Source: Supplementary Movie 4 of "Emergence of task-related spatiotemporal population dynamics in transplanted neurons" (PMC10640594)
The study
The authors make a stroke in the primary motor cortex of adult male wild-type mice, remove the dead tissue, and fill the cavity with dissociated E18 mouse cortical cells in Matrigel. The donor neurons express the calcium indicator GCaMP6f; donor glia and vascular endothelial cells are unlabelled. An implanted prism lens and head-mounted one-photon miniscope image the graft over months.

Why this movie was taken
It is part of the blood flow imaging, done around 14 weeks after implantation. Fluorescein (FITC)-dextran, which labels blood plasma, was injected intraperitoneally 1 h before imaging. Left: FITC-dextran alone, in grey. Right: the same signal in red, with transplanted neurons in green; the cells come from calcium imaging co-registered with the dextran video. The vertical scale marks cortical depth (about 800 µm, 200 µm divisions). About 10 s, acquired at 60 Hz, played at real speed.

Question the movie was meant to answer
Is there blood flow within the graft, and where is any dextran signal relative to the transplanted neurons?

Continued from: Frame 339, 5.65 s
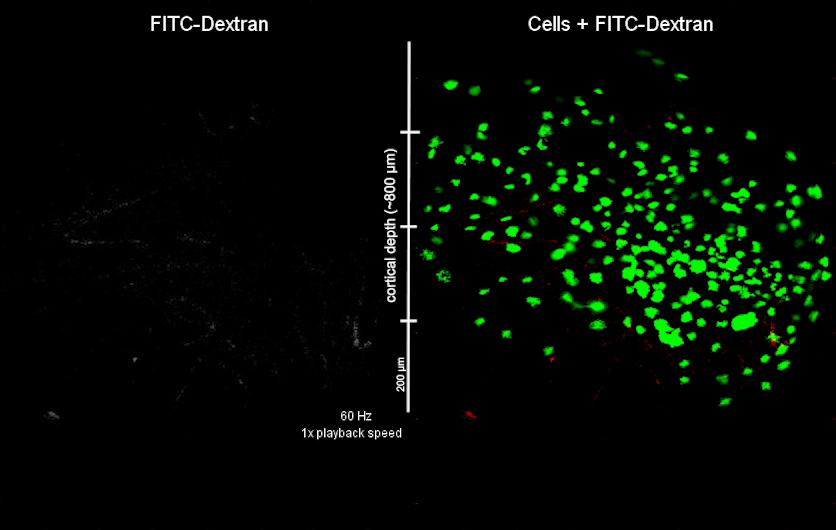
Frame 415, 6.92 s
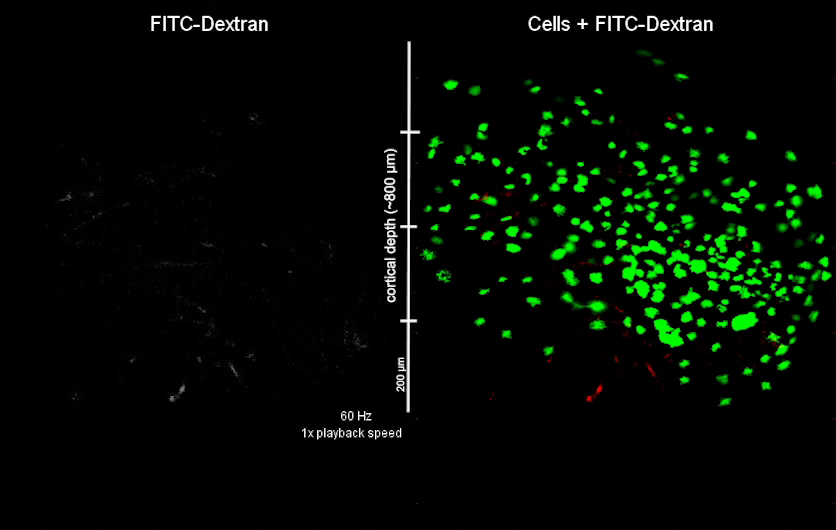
Plasma probably makes at least two passes through the outer part of the serpentine route, strengthening the case that it is one continuous vessel. After the far bend lit at 5.65 s, the brightest stretch lay well along the superficial limb, back toward the cluster side, by 5.87 s. A second stretch then entered the middle limb beside the neurons at 6.07 s and was concentrated near the far bend by 6.29 s, roughly 150 µm away. The superficial limb was also lit by then, and its far end was bright at 6.51 s. Narrow dark gaps between bright stretches moved the same way at a similar pace, about 0.7-0.9 mm/s, as expected of red cells between stretches of plasma. The middle limb lit again at 6.51 s, then both limbs dimmed.

Just deeper than the arc, two stretches of roughly 50 µm lit by 6.92 s, and both can be followed. One slid deeper, away from the arc, at about 0.3 mm/s. The other rose toward the surface at a similar pace and began to bend toward the first vessel. Deep vessels beneath the graft's neurons therefore carry plasma in opposite directions. Shorter stretches lit elsewhere beyond the deepest neurons, without clear direction.

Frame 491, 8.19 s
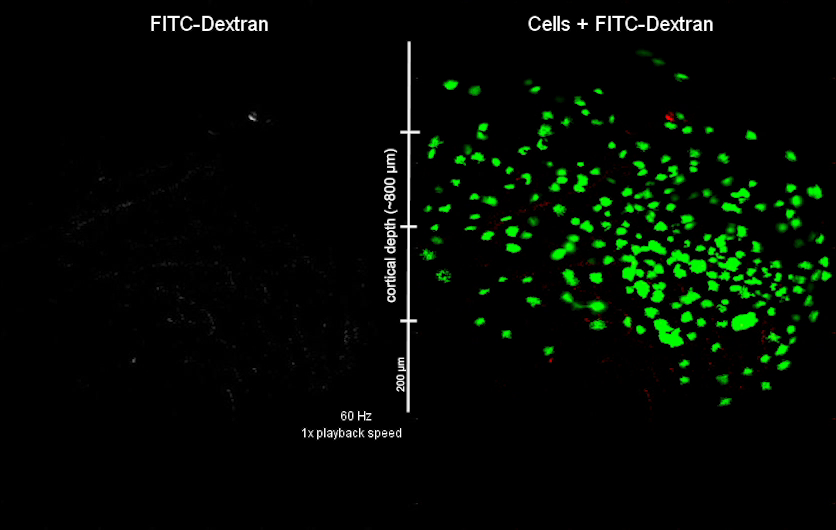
Plasma now moves through the dense neuron cluster itself. Two dextran-rich streaks followed one another round a looped vessel between the somata from before 7.0 to about 7.7 s, at roughly 0.35 mm/s, and each ended as a bright spot at the loop's outflow. The neuron map hides part of this signal, so the overlay understates how closely vessels and cells intermix.

Plasma also probably made a fuller pass through the serpentine vessel, in the order inferred earlier, which strengthens the case for one continuous route. Dextran lay in the deeper limb among sparse neurons at 7.34 s and near the cluster-side bend by 7.56 s. About 150 µm of the middle limb was bright by 7.98 s, then cleared toward the far bend at about 0.9 mm/s as the superficial limb lit by 8.19 s. The far bend was already lit at 7.78 s, however, so successive pulses may overlap.

Beyond the deepest neurons, several stretches lit and vanished between 6.92 and 7.56 s, favouring plasma over leakage. One spot beside a deep, isolated neuron stayed put but flickered several-fold, which fits an end-on vessel better than steadily retained tracer.

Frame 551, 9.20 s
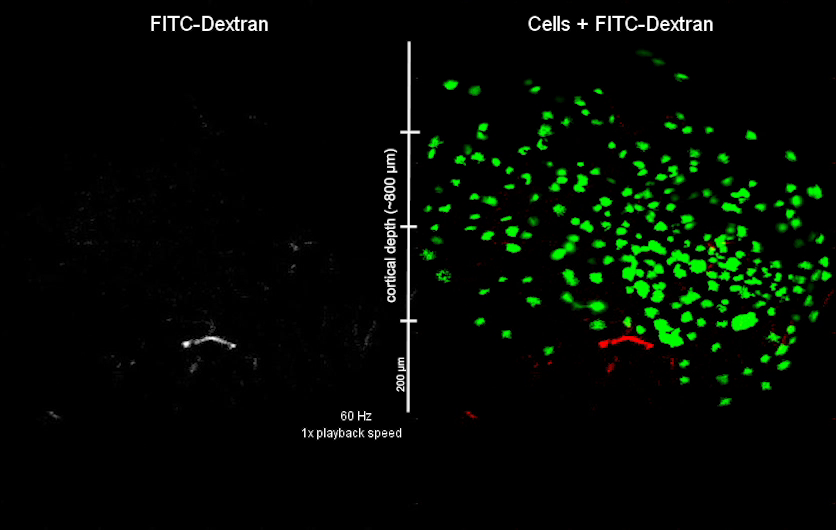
A plasma-rich column refills the arc along the deep border of the dense cluster, so this vessel is still being supplied late in the recording, after nearly five seconds without a strong filling. At 9.03 s only a couple of beads lay at its inflow end. The front then ran toward the neurons at about 0.8 mm/s, and by 9.20 s about 110 µm shone continuously. The even, strong signal suggests a stretch with few red cells. The vessel just deeper brightened strongly only after the arc had begun to fill, so it is an unlikely source of this column.

Earlier, limbs of the serpentine route brightened together at 8.36 s; the superficial one then stayed brightest toward the cluster before fading by 9.03 s, compatible with the earlier direction. A segment crossing the cluster lit around 8.8 s and its signal moved laterally among the neurons, probably toward the looped vessel seen earlier.

Deeper than the arc, a streak of about 60 µm again rose toward the surface, at about 0.3 mm/s, and bent toward the neighbouring vessel. Its direction has been the same in every clear pass. The spot beside the isolated neuron still has not moved.

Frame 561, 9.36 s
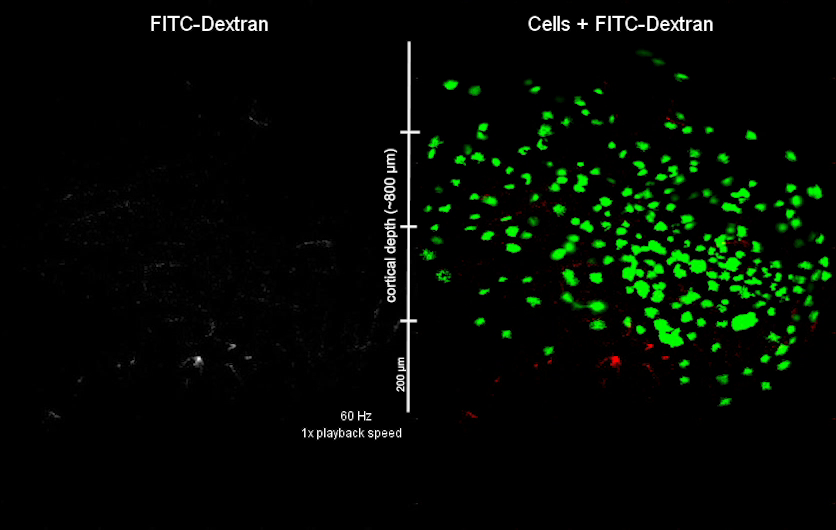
Plasma drains from the arc toward the dense cluster once more. The inflow end began to clear after about 9.22 s and the trailing edge receded some 75 µm by 9.33 s; by 9.36 s only a small remnant lay beside the neurons. That is about 0.9 mm/s, matching the front of the same column but faster than the roughly 0.6 mm/s of some earlier passes, so speed probably varies between passes.

The vessel just deeper brightened as the arc emptied, and its signal gathered into a compact spot at the arc-facing bend while its deep part dimmed. By 9.36 s the signal starts to curve over into the second limb, as it did after 3.9 s. Plasma is therefore probably turning there and heading away, not waiting to enter the arc.

Within the dense cluster, signal extended along about 70 µm of the looped vessel, again placing supply among the neurons. By 9.36 s several mid-depth paths were faintly lit; they brightened too uniformly to show direction, and a slight focus shift could contribute.

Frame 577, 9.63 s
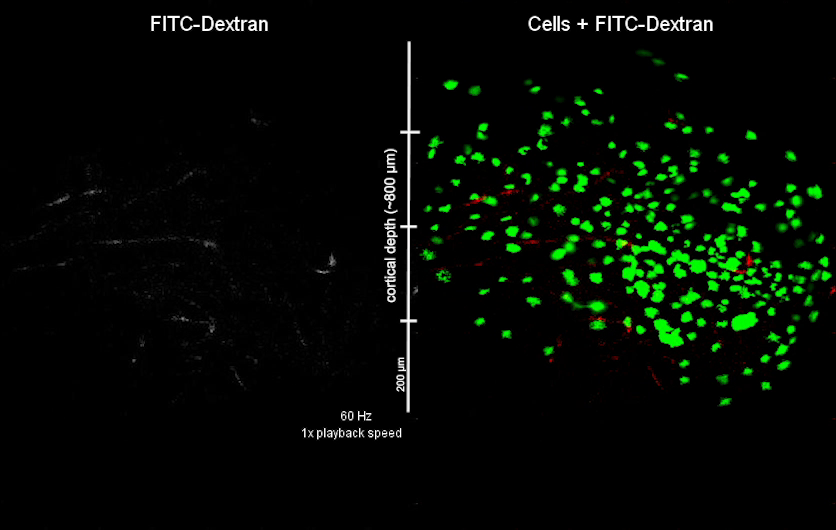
Plasma now travels through the dense neuron cluster as a sharply bounded stretch, the clearest directional flow seen inside it so far. The dextran-rich stretch rounded a bend by 9.45 s, ran deeper between the somata, and by 9.58-9.63 s turned back beneath them, while the limb behind it emptied. Its pace of about 0.3 mm/s, and its course round the loop, match the earlier passes. Because the signal follows sharp turns in sequence, tissue motion or a focus shift explains it poorly. This vessel therefore probably supplies tightly packed neurons directly.

In the lateral vessel, plasma again moved toward the surface, roughly 75 µm in 0.22 s, matching its earlier direction.

The compact spot just deeper than the arc dispersed by 9.41 s, its signal passing round the bend and down the second limb. The arc did not refill, which supports the view that this vessel bypasses it. Long mid-depth and superficial vessels brightened from 9.50 s, too uniformly to give direction.

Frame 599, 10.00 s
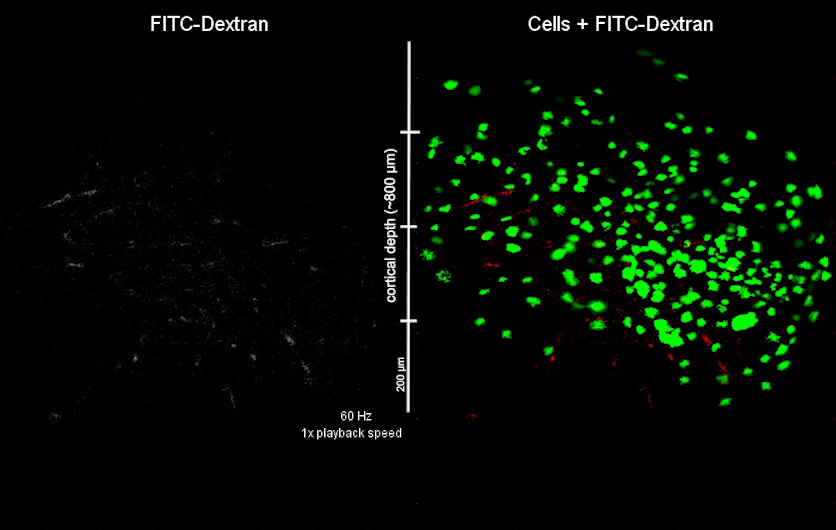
Plasma passes continuously around the far bend of the serpentine vessel, the clearest evidence yet that its middle and superficial limbs are connected. The mid-depth stretch, too uniform to give a direction at 9.63 s, now cleared from its cluster side at about 0.9 mm/s. Dextran reached the bend and entered the superficial limb by 9.82 s, and the middle limb then emptied.

A hooked vessel lit within the dense cluster from about 9.70 s. Its signal rounded the bend by 9.75 s and ran laterally as a streak until about 9.95 s, at roughly 0.5-1 mm/s, again placing flow among the neurons. This includes the segment that carried signal laterally at about 8.8 s. It heads toward the start of the looped vessel, where plasma entered soon after that earlier pulse, so the two may be continuous, but no join is clearly resolved. In the loop itself, plasma moved on back toward the cluster's centre.

The oblique vessel at the cluster's deep border relit by 10.00 s, still without direction. Beyond the deepest neurons, a broad streak came and went, while the spot beside the isolated neuron stayed put but kept flickering, so an end-on vessel is more likely there than retained tracer.

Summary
Fourteen weeks after grafting, vessels thread the transplanted neurons and carry plasma in brief, dextran-rich stretches, probably separated by red cells. In the arc along the deep border of the dense neuron cluster, plasma ran toward the neurons at about 1.2, 2.2, 3.8 and 9.1 s, and each column emptied the same way. A vessel just deeper does not visibly feed it: its plasma turns at a bend facing the arc and heads away, or runs deeper.

At mid-depth, a probable serpentine vessel brings plasma to the cluster's edge, then away through a bend and back along a more superficial limb. Its direction stayed the same in every clear pass. Inside the cluster, plasma rounded a looped vessel repeatedly, clearly at about 1.7-2.2, 6.8-7.7 and 9.2-10.0 s. The lateral vessel and two deep vessels carried plasma toward the surface. Most speeds were 0.2-1 mm/s, within the capillary range in awake mouse cortex (mean about 0.7 mm/s, PMC6636997). Timing differed between vessels, as expected of a network with uneven red-cell traffic.

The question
Yes, plasma flows within the graft, and the movie shows this clearly for several vessels. The best evidence is directional filling and emptying: the arc (1.17-1.72 and 3.84-4.21 s), the cluster loop (9.2-10.0 s), the serpentine vessel (4.1-4.4 and 5.9-6.7 s) and the lateral vessel (0-1.0 s). Neither leakage nor whole-field motion explains these well.

The spatial question is answered partly. Vessels lie between neurons, border the dense cluster and probably cross it, but one-photon imaging superimposes depths and the neuron map hides dextran, so true distances are unknown. FITC and GCaMP emissions overlap, so stationary flickers near neurons could include calcium signal. Vessel origin, oxygen delivery and barrier integrity remain untested here. In similar grafts of embryonic mouse cells, few vessels were donor-derived at four weeks (PMC9952056).

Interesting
The serpentine vessel repeatedly doubles back. This could be a new, incompletely remodelled vessel, and its long route might leave downstream neurons with less oxygen. I am fairly sure it is continuous, because streaks pass its bends in sequence at about 0.7-1 mm/s, but unsure of its immaturity. Two-photon stacks over weeks and oxygen imaging would test both.

The arc alternates between near-empty and plasma columns of about 110 µm, at irregular intervals, with almost five seconds between the last two. Red cells may divide unevenly at an upstream branch, or brief stalls may interrupt flow. I am fairly sure of the intermittency, less so of the cause, because processing could exaggerate contrast. Labelled red cells, line scans and comparison with uninjured cortex would help.

A spot beside an isolated deep neuron stayed put throughout, yet its brightness varied several-fold and nearly vanished around 6.3 s. An end-on vessel with red cells passing fits this best; dextran held in a perivascular macrophage or a stalled capillary should be steadier. My confidence is moderate, because slight focus changes could add flicker. Two-photon stacks, then CD206 and endothelial staining, could distinguish these.

